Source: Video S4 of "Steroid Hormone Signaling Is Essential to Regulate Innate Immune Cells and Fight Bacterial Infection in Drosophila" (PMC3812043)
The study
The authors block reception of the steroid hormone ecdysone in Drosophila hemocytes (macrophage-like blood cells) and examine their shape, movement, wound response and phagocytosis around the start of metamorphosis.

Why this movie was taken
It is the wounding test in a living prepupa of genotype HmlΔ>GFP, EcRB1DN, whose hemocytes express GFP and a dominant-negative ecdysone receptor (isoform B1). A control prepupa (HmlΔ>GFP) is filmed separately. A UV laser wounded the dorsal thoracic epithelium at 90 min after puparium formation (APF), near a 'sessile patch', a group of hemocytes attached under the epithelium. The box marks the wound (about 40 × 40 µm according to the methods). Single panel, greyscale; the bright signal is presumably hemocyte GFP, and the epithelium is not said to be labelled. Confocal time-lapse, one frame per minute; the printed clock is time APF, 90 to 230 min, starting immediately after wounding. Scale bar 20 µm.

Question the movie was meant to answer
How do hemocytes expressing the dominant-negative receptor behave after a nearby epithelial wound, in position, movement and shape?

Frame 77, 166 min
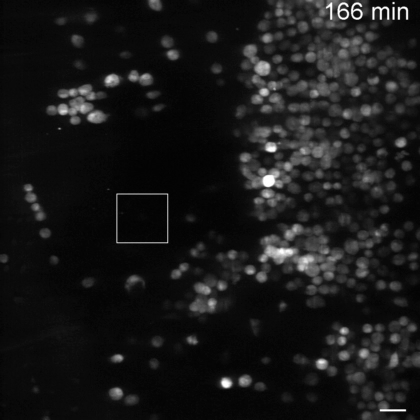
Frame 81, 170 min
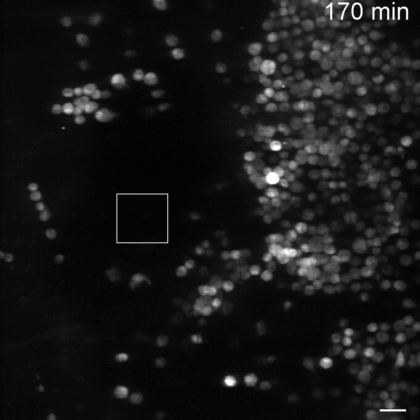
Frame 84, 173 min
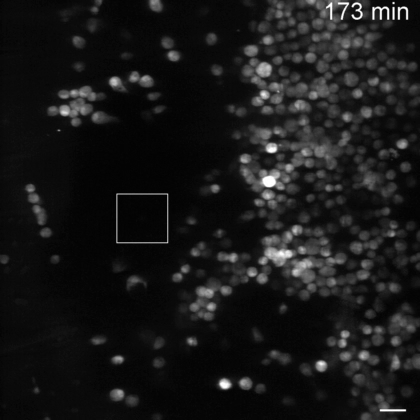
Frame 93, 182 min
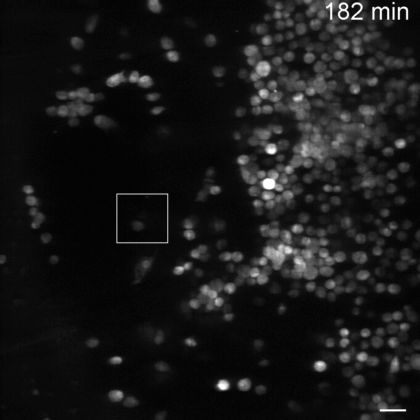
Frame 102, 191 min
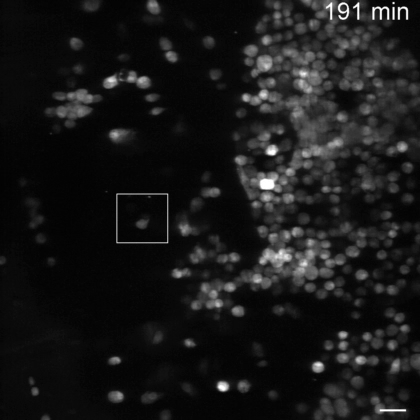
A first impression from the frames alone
Three separate hemocytes switch to directed or polarised motility within about 15 min, some 85-100 min after wounding. Seen: the far-side cell reaches the wound border by about 178 min. The crescent cell turns from an arch into a spindle at 178-180 min and then travels. The tapered cell, which for 50 min had only extended and withdrawn processes, moves bodily after 182 min. These cells lie on different sides of the wound and do not touch. Inference: if each were a random escapee from the dominant-negative receptor, the timing should be scattered. Near-synchrony instead suggests a shared trigger, such as a late wound signal, a prepupal-age change that does not need EcR-B1, or a mechanical event (the tissue slides at 171-172 min). Caveats: there are only three cells, the far-side cell was already moving from about 147 min, and a focus shift in the same period could have made changes easier to see.

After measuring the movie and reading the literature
Three late-moving blood cells, no proven shared start
In one wounded fly prepupa, three blood cells that cannot sense the moulting hormone move late, but two of the three had already been crawling when filming began, so their timing does not establish a common trigger.

What is missing comes first. The claim needs onset times from several wounded receptor-blocked animals and from unwounded ones with isolated cells; there is one movie, so a common trigger cannot be tested here. What can be tested is whether three quiet cells switched on together, and for two of the three they did not, with one caveat.

The far-side cell is most probably the cell beside the wound in frame 1. It walked from 31 to 76 µm in half an hour, joined a chain of cells, left at about 149 min and came back. Its identity behind the chain is inferred, but the return alone began some 25 min before the claimed window. The crescent cell shifted 20 µm by 105 min, against landmark noise of 3-4 µm, rested until about 175 min, then turned from arch to spindle and came back to within 5 µm of its starting place. The tapered cell extended and withdrew processes from early on, crept about 14 µm by 189 min, stalled, and made its main run after 204 min.

Several measurements favour the first reader. A fourth, dim cell, not in the claim, left at 172-175 min, so three bouts start within about 15 min. My automatic mover count, which missed known movers, peaks at 180-190 min (6 of 49 tracks). The wounded control has a slight rise in the same period. Against this, with six to eight hand-counted bouts, three in some 15 min window has a 40-73% chance under random timing (23.5% with five); three preselected cells alone would give about 3%. Chance is not excluded, but neither is it shown to be the cause.

Two disturbances fall in the same period. A dark band crosses the field from right to left in frames 52-120, covering the dim and tapered cells as they start, and the tissue drifts and snaps back at 172 min. The far cell had left earlier, and the crescent's site barely darkened. Whether the band is optical or mechanical is unknown. The far cell also passed within 3-5 µm of the crescent in projection, five minutes before the latter changed, so these two are not clearly independent.

The paper reports very few such cells at the wound and plots a slow average rise, and its Fig S4 shows residual motility after late receptor blockade. Verdict: late movement is real in three of three cells of one animal; a synchronous switch is not established, and intermittent residual motility is the simplest account. Its cause is untested.

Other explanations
1) Local mechanical event (about 0.22 as a contributor). A dark band sweeps leftwards at roughly 5 µm/min; tissue drifts in frames 77-82 and snaps back at 83. For: 2 of the 4 late cells (dim, tapered) start inside the band, and round cells gather below the patch as it passes. Against: the far cell set off at about 149 min, before the band arrived; the crescent's site barely darkened (ratio at least 0.82). The nature of the band is unknown; it may be purely optical.
2) Contact relay from far cell to crescent (about 0.10, that cell only): projected gap 4-7 px (3-5 µm) at frame 82, outlines merged at a low threshold, change 5-6 min later. 1 event; depth unknown.
3) Age-timed activation not needing EcR-B1 (about 0.10). For: the slight S3 rise and the S3 mover count at 170-180 min. Against: early movement in this movie; no rise in unwounded DN movie S2, whose field is nearly all patch.
4) Shared late wound signal (about 0.08). For: all 4 late cells end nearer the wound or head its way. Against: no step in Fig 4F; attractant release inferred to last about 30 min in pupae with normal hemocytes.
5) Refocusing or slide alone (about 0.05). Against: 20-57 µm landmark-corrected displacements and real shape change.
Not exclusive, so values need not add to one.

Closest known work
Nearest: PMC3812043 (the source, opened): same movie; low residual recruitment and motility plotted as averages. What is left is only single-cell timing in one animal, and the claimed synchrony is not established. PMC3863427 (opened, passages): ecdysone activates hemocyte motility and dominant-negative EcR blocks it; mostly ex vivo, no wound and no late synchronous onset in the passages read. PMC4985561 (opened, passages): wound attractant released for about 30 min, spreading at 200 µm²/min, temporary desensitisation that recovers by 3 h; normal hemocytes, two-wound design, no synchronous late switch in the passages read. PMC6101747 (opened, passages): method paper for 18 h pupae, restates the desensitisation. PMC10560556 and PMC12393715: search hits only, not opened.

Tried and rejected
Automatic mover census: missed known movers (far cell's approach, crescent) and counts likely identity jumps; its peak at 180-190 min (6 of 49) is reported as counting against me, but it is not reliable either way. Automatic far-cell track locked on to a small stationary cell before frame 68 and the drawn box after 87; replaced by hand-read positions. My first distances ignored tissue drift and overstated the crescent's retreat (46.5 instead of 42 µm at 105 min); corrected in a check. Whole-field activity is brightness-sensitive and too coarse to time a few cells. A check used a clock 15 min late for S1.

